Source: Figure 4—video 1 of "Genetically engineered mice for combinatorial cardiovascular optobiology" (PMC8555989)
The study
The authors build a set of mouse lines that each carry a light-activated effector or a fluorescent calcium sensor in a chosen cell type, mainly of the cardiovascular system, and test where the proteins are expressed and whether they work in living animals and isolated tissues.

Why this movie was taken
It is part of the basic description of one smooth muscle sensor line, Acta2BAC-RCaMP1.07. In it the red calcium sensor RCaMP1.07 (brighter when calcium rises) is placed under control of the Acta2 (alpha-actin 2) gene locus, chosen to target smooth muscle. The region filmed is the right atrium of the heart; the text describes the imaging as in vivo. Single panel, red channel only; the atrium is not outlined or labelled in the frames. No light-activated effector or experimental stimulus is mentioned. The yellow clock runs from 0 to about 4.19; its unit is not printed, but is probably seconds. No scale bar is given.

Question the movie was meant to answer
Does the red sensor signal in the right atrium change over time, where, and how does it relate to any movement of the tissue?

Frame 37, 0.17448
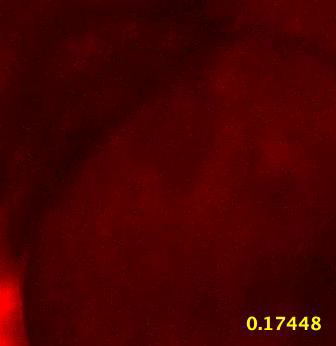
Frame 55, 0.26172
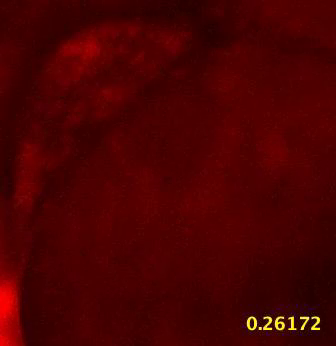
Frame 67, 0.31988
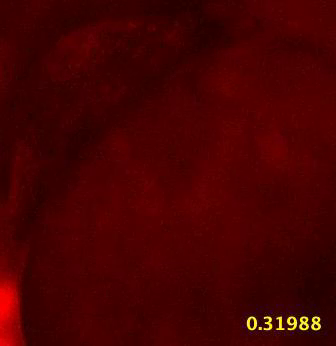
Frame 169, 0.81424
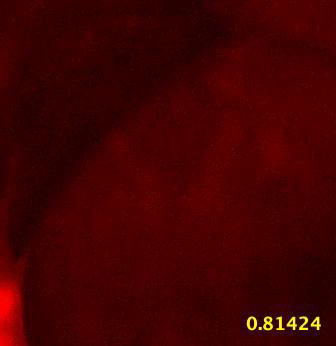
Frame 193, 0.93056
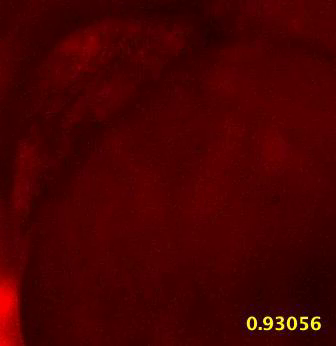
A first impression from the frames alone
A smooth-muscle calcium sensor flashes across the whole atrial wall with each beat, suggesting expression in atrial myocytes. Seen: six whole-lobe RCaMP1.07 flashes, each bright within one or two clock steps, mostly gone about 0.09 units later, and each joined to an inward movement of the wall. Near the peak, bright strands with dark gaps fill the lobe (clock 3.606), like pectinate muscle rather than isolated vessels. Known: smooth muscle actin is made by embryonic cardiomyocytes until birth (PMC5715695), so a BAC could stay active or be expressed out of place in adult atrial muscle. Inference: most of the signal comes from atrial cardiomyocytes, so this line would not be smooth-muscle-specific in the heart. Summed signal rises many-fold and the lobe stays bright while re-widening, so compaction alone does not explain it. The cell type is not shown directly.

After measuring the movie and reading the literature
Smooth-muscle sensor mouse: atrial wall flashes every beat
In one film of a mouse line described as carrying a calcium sensor in artery smooth muscle, the right atrial wall lit up at all six atrial beats, probably because atrial heart muscle cells also carry the sensor, although the cell type was never shown.

No test here identifies the cell type. Atrial sections, isolated cells and an inert-fluorophore control are all missing, and the construct carries no second colour to divide out motion.

What is seen is solid, in one movie of one animal. The right atrium lights up in 6 of 6 beats, from about 50 to 130-138 grey levels, without saturation or fading. Light summed over the atrial territory nearly doubles (1.91-1.99-fold) in all six even with no background removed.

Is it calcium or squeezing? The evidence is mixed. Against calcium alone, brightness follows the wall closely: at matched edge positions it is higher on the way out in 6 of 6 beats, but by only 8-17% in four of them. The fall to half, 28-46 ms, is also quicker than this sensor in neurons and slightly quicker than a relative at body temperature. For calcium, brightness differs (39 to 50) at the same full contraction, and in 2 of 6 beats it goes on rising while the wall is already moving outward. The resting wall is barely brighter than its dark surround, so there is little to concentrate. The ventricle beats out of step, three events to six, and its contractions do not light the atrium (2 of 2). I infer a real transient whose apparent size and rapid fall are exaggerated by movement and refilling; the trace should not be read as calcium kinetics. I cannot say whether light leads movement.

Which cells? A signal over the whole lobe, rising within two or three images at every atrial beat, is typical of heart muscle and not of vessel smooth muscle. I put cardiomyocyte origin at about 80%, by inference.

The paper already reports cyclic fluorescence with right atrial contraction and prints frames of this movie. It also calls the line selective for arterial smooth muscle, shows vessel-only sections in fields not identified as atrium, and says off-target lines were eliminated while warning of integration effects. Only the cell-type consequence is left to add.

It is ordinary in kind. Cardiomyocytes make smooth muscle actin until birth, and the SM22α-Cre driver marks about 90% of cardiomyocytes. Persistence in postnatal atrium would be a new instance, but the animal's age, founder effects and cell type are all open. The ventricle's weaker signal outlasts its motion in 2 of 2 events, a hint and no more. The useful message is modest: check atrial sections of this line before assigning its cardiac signals to vessels.

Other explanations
1. Motion, compaction or loss of light-absorbing blood with little calcium change (about 13%). For: close coupling to wall position at matched edges, thresholded area down to 0.68, fall faster than the sensor is known to report. Against: summed light rises 1.9x at least on a linear display; rest signal (50) is near the dark level (42-48), leaving little to compact; brightness rises during re-expansion in 2 of 6 beats. It is not excluded without an inert fluorophore.
2. Vascular, endocardial or interstitial smooth muscle as source (about 5%). For: vessel-only label in the published section. Against: whole-lobe signal, every beat, mostly over in about 0.1 s.
3. Lamp flicker or spill-over (under 1%): distant ventricle changes about 2 grey levels at a flash; the halo nearby is 12-20.
4. Ventilation (about 1%): 95 breaths/min is given for other preparations, close to 88/min here, but intervals drift by more than one image and the lobe visibly contracts.
5. Repeated or spliced frames: the holds are a display rate; beats differ in detail.
Separate question, the weak ventricular signal: in 2 of 2 events it leads border motion by about one image or less and outlasts it (48-53% versus 18%). Weak myocyte expression or compaction; undecided.

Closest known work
Nearest: PMC8555989 (opened) reports and pictures this same flash; what is left as new is only the inference that the source is atrial muscle, at odds with the stated arterial selectivity.
PMC5715695 (opened): smooth muscle actin in cardiomyocytes from E7.5, persisting until birth; same gene and cell class, earlier stage, no calcium readout. It cites an Acta2-BAC mCherry mouse (Armstrong 2010), which I did not find or read.
PMC9263136 (opened): SM22α-Cre, another smooth-muscle driver, labels about 90% of cardiomyocytes; different gene, and Cre records past expression.
PMC3393713 and PMC6422079 (opened): sensor kinetics. PMC5480891 (not opened): R-CaMP1.07 reporter mouse.

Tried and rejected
My earlier statement that brightness clearly precedes narrowing is withdrawn: the edge test leaves it unresolved. The area-based rise-fall difference is also dropped. Phase correlation of the ventricle failed (it locked onto the atrial flash; then errored); border tracking replaced it. No wave direction: the rise takes only two or three images. No true fold change: black level unknown. Atrioventricular mismatch (six to three, delays 0.35 and 0.44) is real in the pixels but in a very slow heart may reflect the preparation. Ten searches of open PMC titles and abstracts found no report of adult atrial expression from an Acta2 BAC; that is weak evidence of absence.

